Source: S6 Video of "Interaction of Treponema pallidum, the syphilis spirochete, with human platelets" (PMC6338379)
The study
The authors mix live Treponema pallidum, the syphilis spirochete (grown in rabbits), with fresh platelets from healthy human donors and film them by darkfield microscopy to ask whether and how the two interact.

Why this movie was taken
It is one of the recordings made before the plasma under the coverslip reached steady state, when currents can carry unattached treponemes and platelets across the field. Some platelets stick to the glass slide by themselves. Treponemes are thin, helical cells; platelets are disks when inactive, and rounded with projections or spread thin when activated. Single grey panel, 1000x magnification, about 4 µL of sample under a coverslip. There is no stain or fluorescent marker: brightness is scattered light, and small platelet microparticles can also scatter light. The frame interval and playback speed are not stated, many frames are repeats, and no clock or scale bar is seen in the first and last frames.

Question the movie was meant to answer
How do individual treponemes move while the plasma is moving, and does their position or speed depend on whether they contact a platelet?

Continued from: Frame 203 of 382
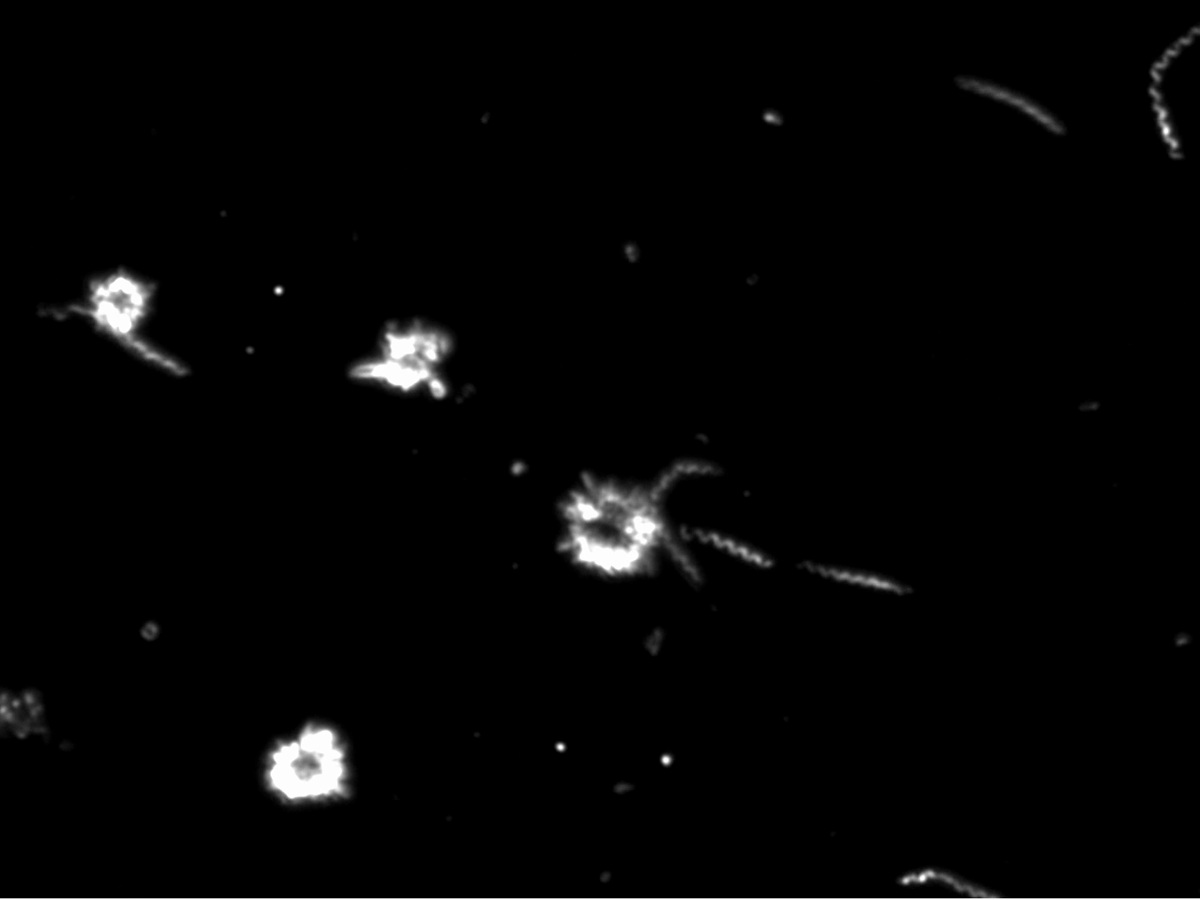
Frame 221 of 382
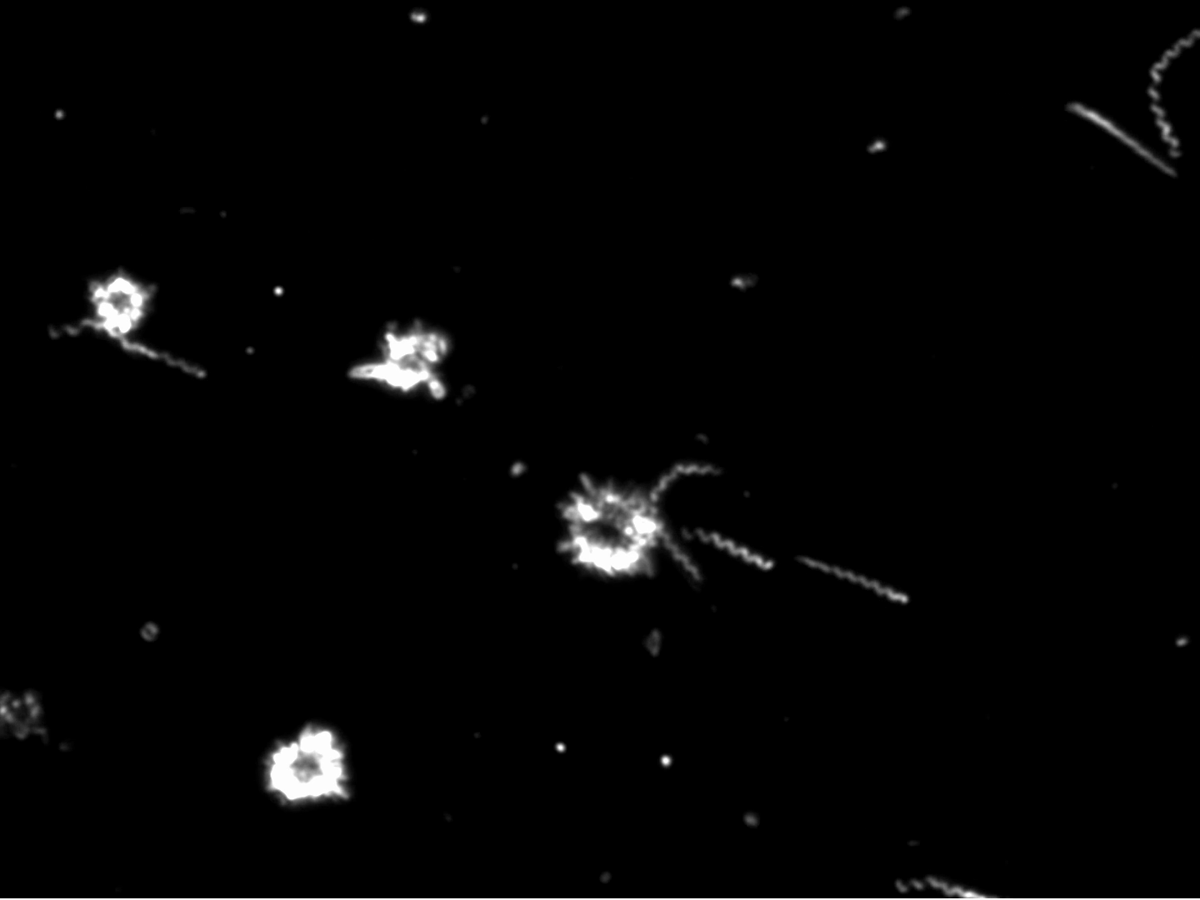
The treponeme on the small ringed platelet has nearly stopped sliding, although the plasma is still moving. Both its ends shift slightly downstream until about frame 212, then show little net advance. Over the whole interval it covers roughly a seventh of the distance travelled by the free treponeme and nearby particles, a much stronger brake than in the last interval. Mid-body still lies against the platelet's underside, with an arm on either side, and the downstream arm alternates between waviness and straighter coils. The slide-then-stall pattern fits adhesive bonds that slip and re-form, although a body bent around platelet projections could also catch. The continued bending probably reflects flagellar activity, so the stall does not mean that the cell has stopped moving its body.

The free treponeme keeps pace with suspended particles while its bow comes and goes. It now comes close to the tip of the held treponeme at the field's edge, but nothing shows that they have joined. The other restrained cells rock or flex with little net travel.

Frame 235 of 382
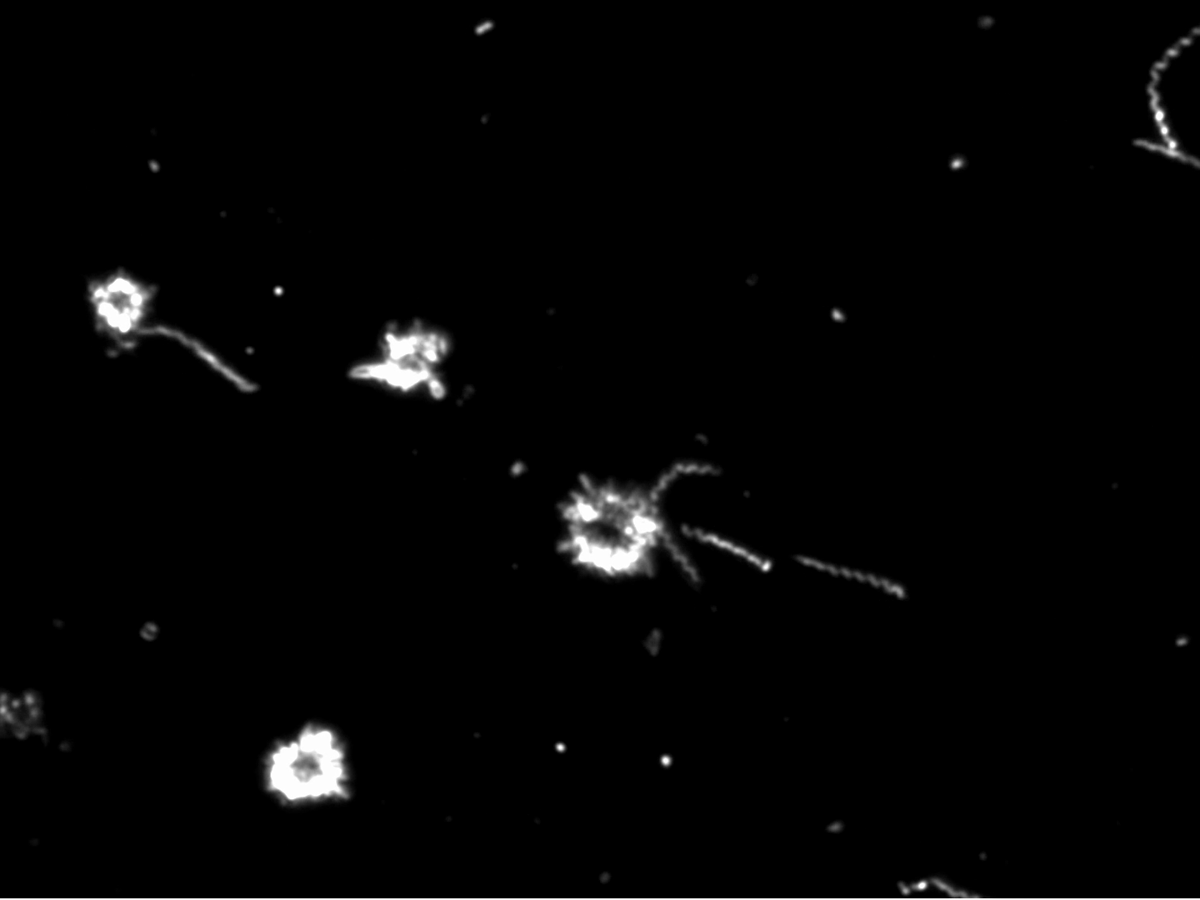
The treponeme on the small ringed platelet slips again, so its stall was temporary and the contact works as an intermittent brake. Both its ends move downstream, most clearly after frame 226. Overall they cover about half the distance of the nearest drifting particle and roughly three-quarters that of slower ones, far more than during the stall. How much braking remains is therefore uncertain, because particles in this film do not all move at one speed. Contact passes from mid-body toward the rear, leaving only a short hooked segment beneath the platelet while the long arm extends downstream. Flow probably pulls the body along as weak bonds break and re-form, although the hook could also be catching on platelet projections. The long arm swings, then changes from clear coils to a smoother form, so flagellar activity probably continues; directed swimming could add to the slide.

The free treponeme keeps moving out of view at roughly the pace of suspended particles. It crosses the tip of the held cell at the field's edge, but its continued travel argues against firm capture. The treponemes downstream of the large platelet flex or rock in place.

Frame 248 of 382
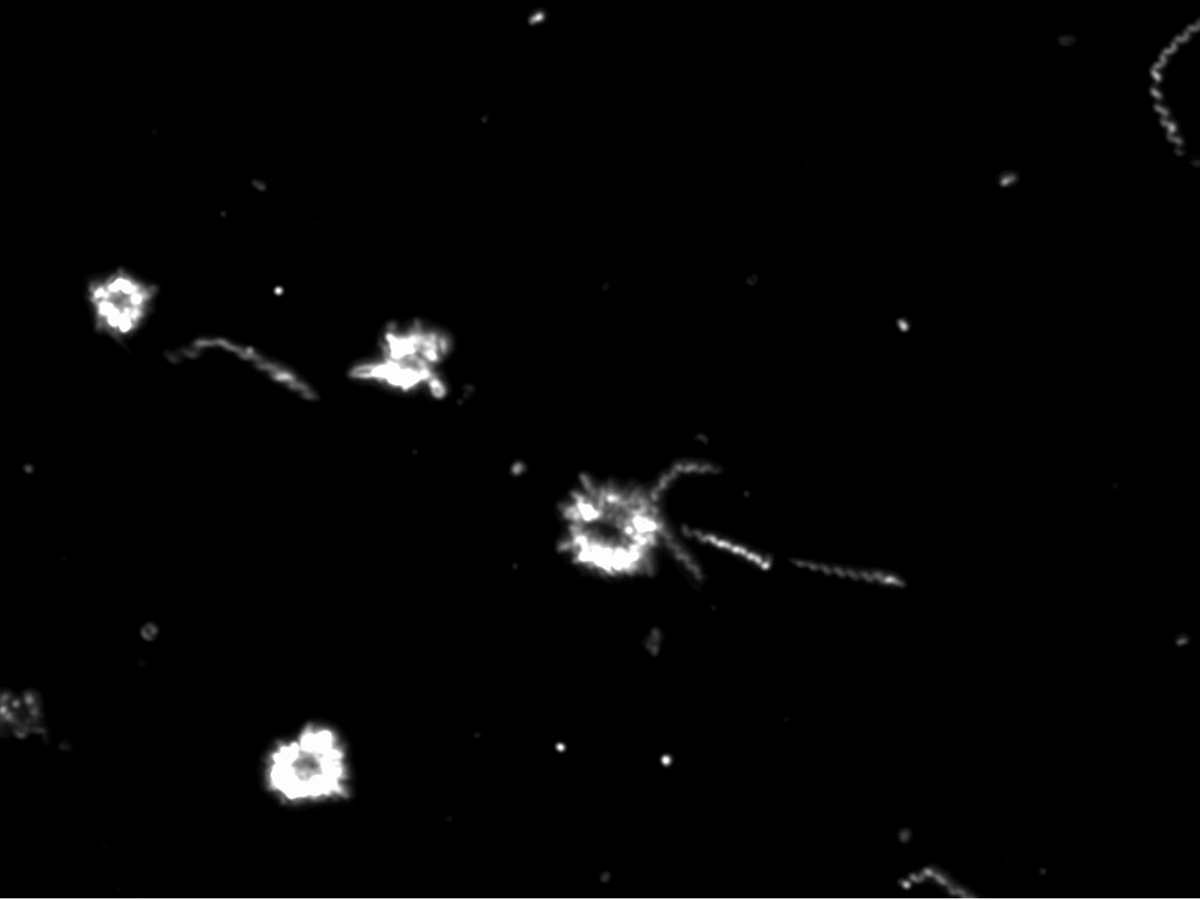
The treponeme on the small ringed platelet lets go, showing that this contact is reversible. Its hooked rear slips from beneath the platelet, and a clear gap separates them by about frame 244. Both ends move about as far as the slower suspended particles but only a little over half as far as the nearest one, almost the same share as in the last interval. The cell therefore does not spring forward when the gap opens, so the last contact was probably already holding it only weakly. Flow likely outpulled the last few bonds as the contact ran out of body, although unhooking from platelet projections remains possible. The treponeme keeps its bent shape with shifting coils, so flagellar activity may have helped, but its travel needs no directed swimming. The platelet stays in place with its spiky ring, so its hold on the glass outlasts the treponeme's hold on it.

The other free treponeme leaves the field without dragging the held cell's tip along, further weakening the idea of capture. Downstream of the large platelet, the fourth treponeme swings slightly while the group remains restrained.

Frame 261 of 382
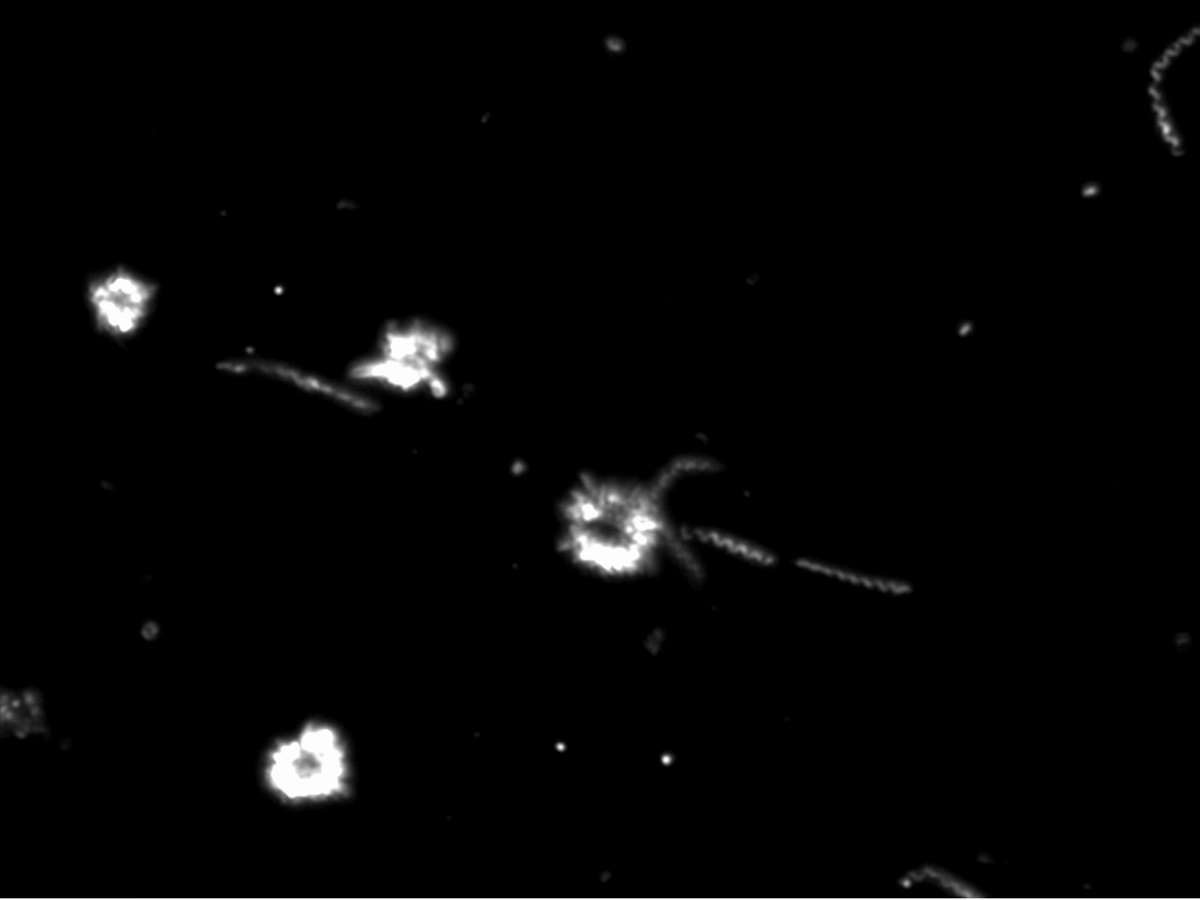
The released treponeme now drifts freely with the plasma, yet its pace relative to the plasma rises only slightly after platelet contact ends. It covers nearly as much distance as the slowest nearby particle and about two-thirds as much as faster ones; against the nearest particle this share was already a little over half while the rear was coming free. Flow probably carries it, perhaps more slowly because it lies deeper in the film near the glass; swimming against the current could also contribute. Part of its slowness during the last slip may therefore have come from its depth rather than from the platelet. Its body slides past a stationary speck without catching, while its arch flattens and its long axis turns closer to the flow. Elastic recoil after release, shear or flagellar activity could all straighten it.

Its leading part now passes close beside the projection of the irregular platelet group, but it has not slowed, so nothing yet shows a second capture. The treponemes downstream of the large platelet still hold their places, with only slight rocking and a small downstream shift in the fourth, and the cell arrested away from platelets keeps its end in place. The same current therefore moves only the unrestrained cells.

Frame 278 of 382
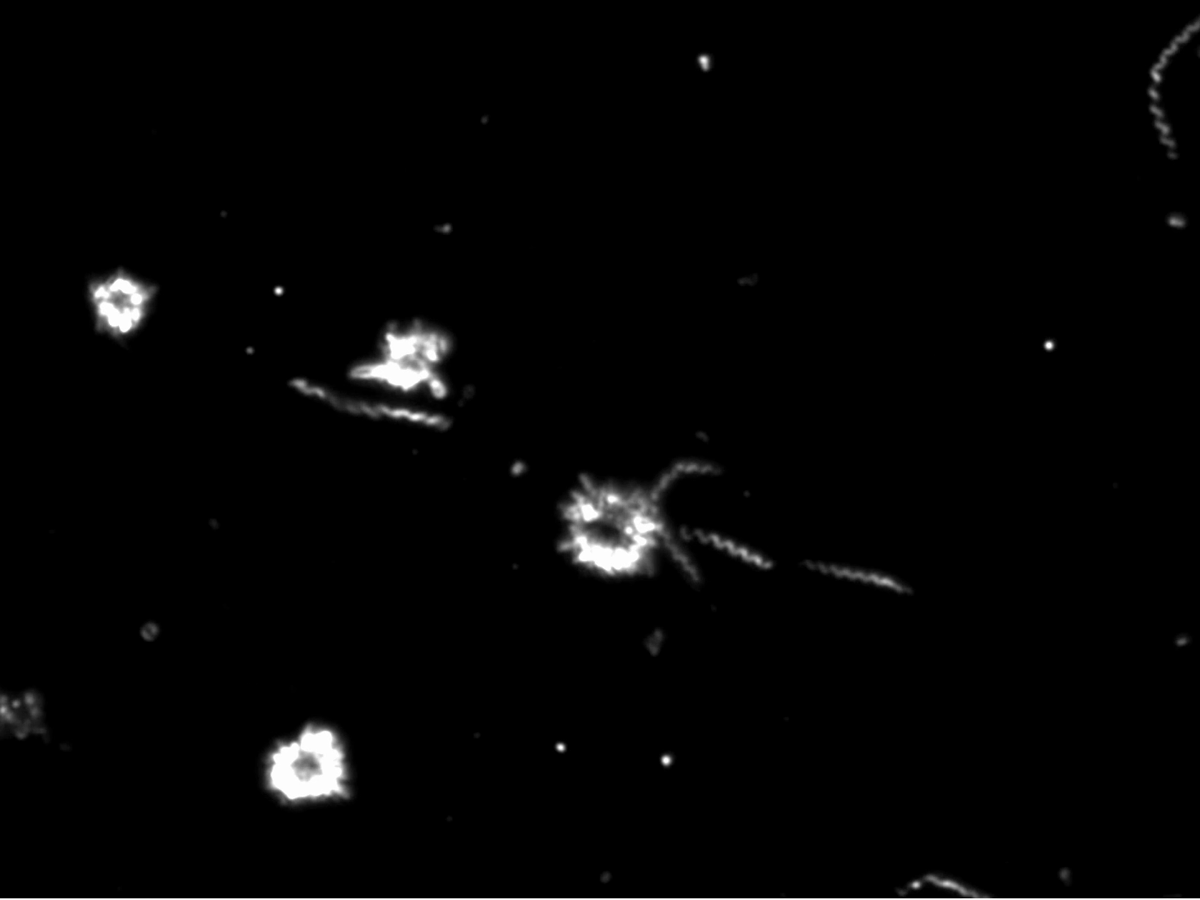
The released treponeme passes beside the irregular platelet group without being caught, so coming near activated platelets is not enough to stop it. Its front end moves from near the group's projection to beyond its downstream corner. The whole field is out of focus around frames 268-275, when its flank runs closest to the projection, so a light touch there cannot be excluded; a narrow gap is clear by the current frame. Both ends advance about equally, by nearly as much as the slowest suspended particle and about two-thirds as much as the fastest. This fits transport by plasma flow; a cell held at one point would pivot or lag. It may simply miss the platelet surface, or pass at a different depth, so this does not show that the group cannot bind it.

Its forward arch flattens into a shallow bow in the opposite direction, probably through flagellar activity, with flow around the platelets possibly contributing. The coils sharpen as focus returns, so that is not evidence of a motility change. The treponemes beside the large platelet and the cell arrested away from platelets still hold position, flexing only slightly.

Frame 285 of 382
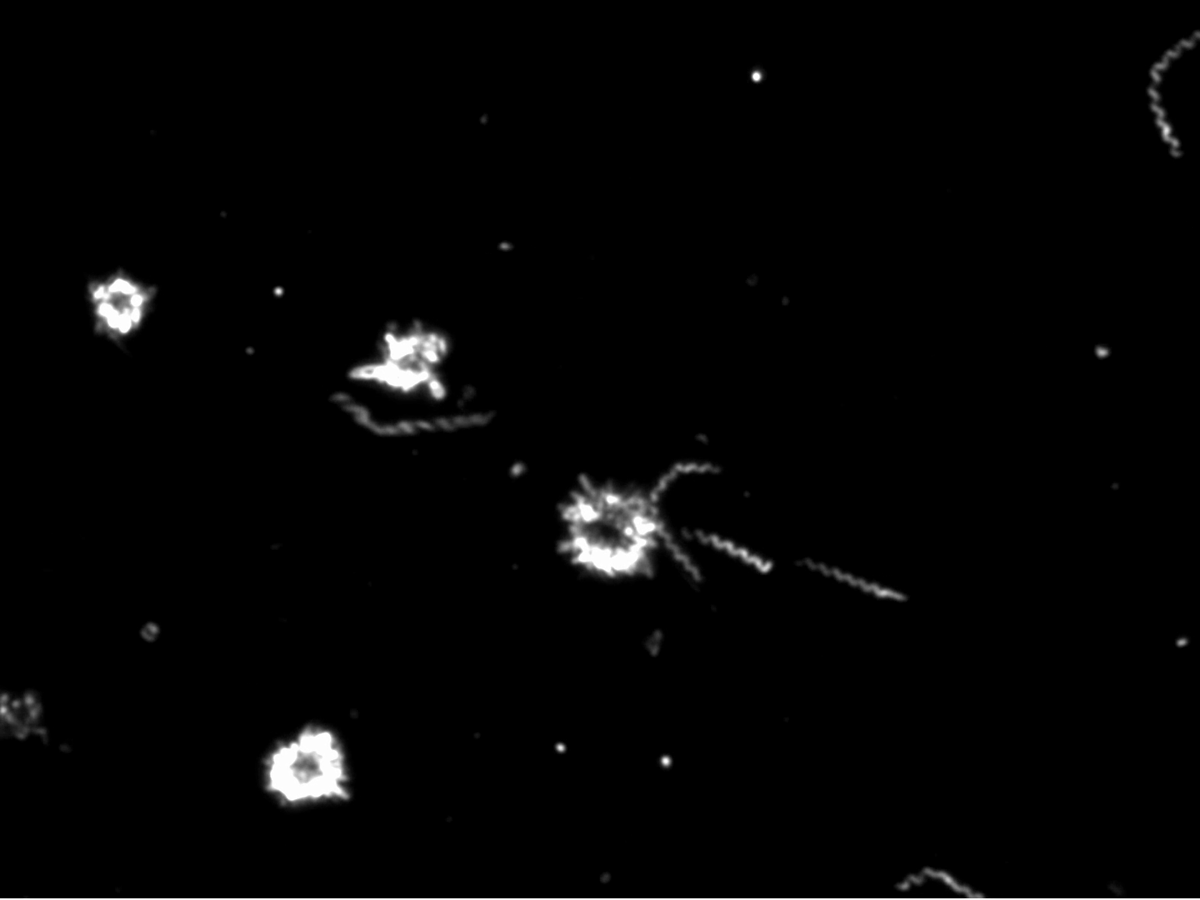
The released treponeme bends sharply as the plasma carries it beneath the irregular platelet group, yet this bend does not slow it. Both ends advance steadily and almost equally, by roughly four-fifths as much as suspended particles, and a narrow gap remains between the cell and the group. Its rear end passes below the group's projection without lagging, so no hold by the platelets is evident even as more of the body goes by.

The shallow bow becomes a kink nearer the rear by frame 280, then persists and tightens as the front arm tilts. Torque from the internal flagella probably produces this bend, although uneven flow around the platelets could contribute. Bending without a matching change in speed suggests that active body movement contributes little to its travel here.

Downstream of the large platelet, the fourth treponeme's far end swings slightly while its near end stays almost in place, favouring restraint toward the near end. The other restrained cells hold position.

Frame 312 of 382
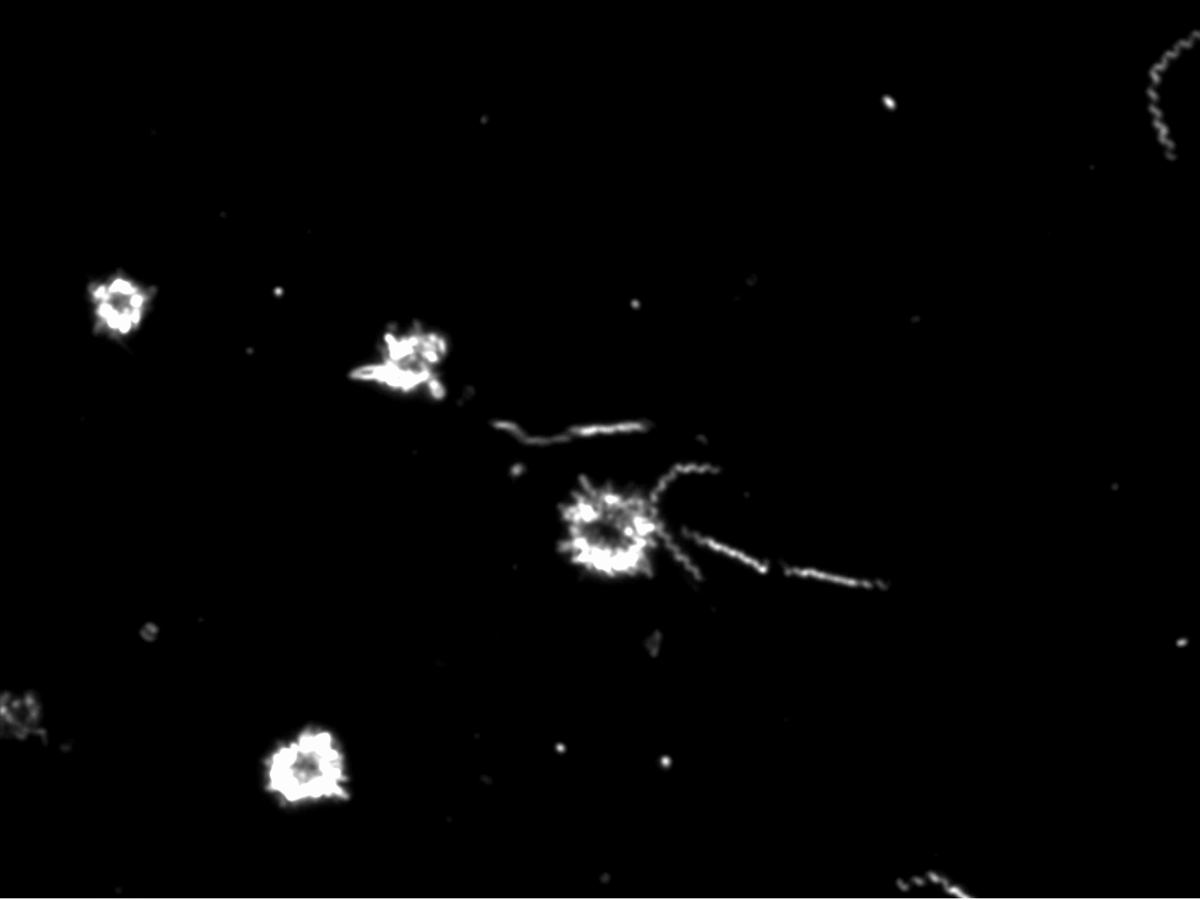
The released treponeme clears the irregular platelet group and now slightly outpaces suspended particles instead of lagging. Both ends advance by about 10-20% more than the particles, mostly because the cell gains on them after frame 299. Flow still explains the direction, but a faster layer of the film, the channel between platelets or added swimming could supply the extra distance. The last note's view that active movement contributes little is therefore less secure. Its kink first deepens as the front arm lifts, then broadens and flattens, probably through flagellar torque with help from shear. It passes a stationary speck without catching.

The fourth treponeme downstream of the large platelet shifts gradually upstream, so its near end almost reaches the third cell's far end. Flow cannot readily push it that way; flagella-driven crawling or recoil of a stretchy tether could. Its near-end restraint is thus not rigid. The other held treponemes keep their places.

